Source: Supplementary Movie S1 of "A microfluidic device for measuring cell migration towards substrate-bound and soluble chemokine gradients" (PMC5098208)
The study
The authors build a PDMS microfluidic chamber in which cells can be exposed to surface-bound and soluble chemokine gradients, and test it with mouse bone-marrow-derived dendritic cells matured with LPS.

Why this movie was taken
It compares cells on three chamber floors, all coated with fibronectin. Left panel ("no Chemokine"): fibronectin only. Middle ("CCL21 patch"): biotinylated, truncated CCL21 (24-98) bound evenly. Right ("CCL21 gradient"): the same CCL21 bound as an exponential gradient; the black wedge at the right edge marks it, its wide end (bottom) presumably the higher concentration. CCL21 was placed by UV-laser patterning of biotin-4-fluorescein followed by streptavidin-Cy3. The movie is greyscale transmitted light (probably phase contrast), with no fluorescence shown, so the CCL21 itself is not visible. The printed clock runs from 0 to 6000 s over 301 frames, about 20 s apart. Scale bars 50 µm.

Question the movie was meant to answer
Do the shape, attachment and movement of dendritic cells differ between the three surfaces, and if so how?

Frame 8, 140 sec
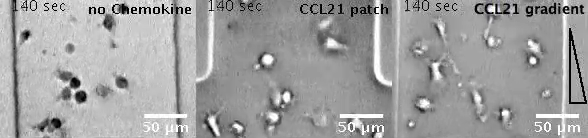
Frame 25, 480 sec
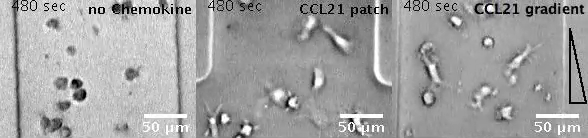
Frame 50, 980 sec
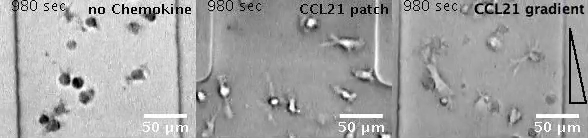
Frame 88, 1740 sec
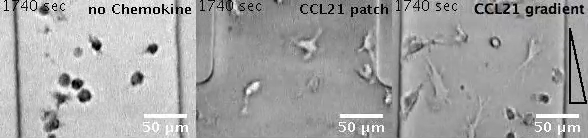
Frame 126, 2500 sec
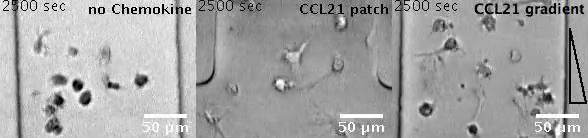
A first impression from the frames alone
A non-travelling dendritic cell repeatedly turns pale and dark while its touching neighbour stays dark, suggesting pulsed flattening and rounding. Seen: in sampled frames this cell is dark at 340 s, pale at 480-500 s, dark at 840 s, paler at 1020-1200 s, dark at 1360 s, pale with an extension at 1540 s, dark at 1700 s, paler at 2040 s and dark at 2400 s, with little net travel. The adjacent cell stays dark, so global focus drift alone does not explain it. Inference: it may run a recurring protrusion-contraction cycle (actin spreading, then myosin contraction) every few hundred seconds without converting it to movement. The notes call the clustered cells quiet and describe only single spreading events.

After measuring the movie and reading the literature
Dendritic cell flattens and rounds in place
On plain fibronectin one mouse dendritic cell repeatedly flattens and rounds up, at irregular intervals of about 4 to 12 minutes, while staying within about a cell's width of an almost motionless neighbour; a cell crawling freely in the same view changes shape in a similar way.

No rhythm is shown, and the cause cannot be tested in this movie. What is real is that one dendritic cell on bare fibronectin turns pale and dark repeatedly beside a neighbour that stays dark. Over frames 1-150 its darkness ranges from 96 to 160 grey levels while the neighbour keeps to 170-189 and a static object hardly changes. Deep pale episodes fall at frames 3-12, 23-42, 53-65 and 76-84, with shallower ones after that and deep ones near 176 and 245. The outline is continuous through frames 1-160 and no frames repeat.

Paling is mostly spreading. In 5 of 7 dips the cell is larger than at the neighbouring dark peaks, and in 6 of 7 it is longer; only 4 of 7 show a more ragged outline. With a fixed threshold the area change is small, and some pale frames are plain discs, so a change in height of that one cell may contribute. A free cell on the same floor is larger in 11 of 12 dips, so the behaviour is not peculiar to the paired cell; two other tracked cells show no link between darkness and area.

The suggested rhythm fails. Autocorrelation does not beat correlated noise in any of 7 cells. A spectral peak near 500 s is nominally significant, but the dark neighbour passes the same test. Intervals vary from 260 to 700 s, and their regularity and number over frames 1-266 are within the noise range.

What remains is that the paired cell stays put while active. Its mean squared displacement is 47 um2 at 3000 s, against 424-684 um2 for random walks made from its own or the free cell's steps. It was picked because it stays put, so the small p value is optimistic. Contact with the neighbour could hold it, but gaps open, two cells of the nearby group travel, and a sticky patch would look the same.

The paper says these cells are loosely attached and round 'with constant protrusions'. All five figures and the supplement plot tracks, angles, speeds or chemokine, not shape over time. The nearest measured result is in T cells in collagen, which oscillate about every 100 s and reach out while stopped. The other two movies are too coarse to test it.

Verdict: a true observation with an ordinary explanation; actin-myosin cycling is inference and a clock is not demonstrated.

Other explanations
1. Regular clock near 500 s (about 5%). For: spectral peak p = 0.002-0.015 in A. Against: control B passes the same test at about 231-236 s; autocorrelation 0 of 7 cells; interval CV p = 0.15; dips no more than the 95% null over frames 1-266. The tests do find a synthetic 520 s signal.
2. Focus or illumination drift (under 3% as the whole cause). For: A-B r = 0.39. Against: static object r = 0.10, visible outline changes.
3. Cell or segmentation swap (under 3% for frames 1-160; higher later). Against: continuous outline.
4. Single-cell height or focus change (about 10% as a contributor). For: some pale frames are plain discs (24-26, 36-38); 3 of 7 dips are not less solid. Against: 6 of 7 dips are longer.
5. Tether to B as the reason A stays (about 30%; compatible with the main explanation). For: bounded distance, MSD far below random walks; C, also beside B, has low MSD. Against: gaps of 3-5 px open at frames 25, 31, 55 and 97; pale v dark centroid distance is identical, 14.3 px; E and F, in the nearby lower-left group, do travel. A sticky patch of floor is equally possible.

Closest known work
- PMC5098208 (source; opened): same movie, 'round morphology with constant protrusions'. What is left: single-cell timing, and one cell held in place.
- PMC9090490 (opened; nearest measured result): T cells in 3D collagen, shape oscillation about every 100 s while running; stop-mode reaching with autocorrelation decay about 250 s. Same: leukocyte shape cycles, including in stopped cells. Differs: cell type, 3D, faster, demonstrated periodicity.
- PMC2864235 (opened): alternating expansion and retraction as the definition of amoeboid motility. Same kind; measures pseudopods.
- PMC9395945 (opened): LPS-activated mouse BM-DCs on fibronectin; stable CCL19 gradient stabilises protrusions, oscillating CCL19 gives short-lived ones. Same cells and coating; no spontaneous in-place cycle in the passages read.
- PMC2705188 (opened): contractility of non-adhering cells, after microtubule loss or spindle movement.
- PMC10202956, PMC8942371, PMC7380942, PMC11378911 (abstracts only): podosome oscillations, Rac/Rho protrusion-retraction cycles, excitable Rho; possible mechanisms.

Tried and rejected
- Fixed period: 0 of 7 cells by autocorrelation; spectral test also passes the control B.
- Recurrence above noise: nominal in 2 of 7, none after correction.
- Duplicate frames, common-mode focus, replacement cell.
- Paling as loss of contact with B: gap 2.3 v 1.6 px, r = -0.17; centroid distance 14.3 v 14.3 px.
- A fixed direction of excursion: the A-B vector at dips varies.
- Movies S2 and S3: survey gave no output; by eye too coarse.
- Not run: patch and gradient panels (contrast changes over time); any test of actin, myosin, calcium or adhesion (needs new experiments).

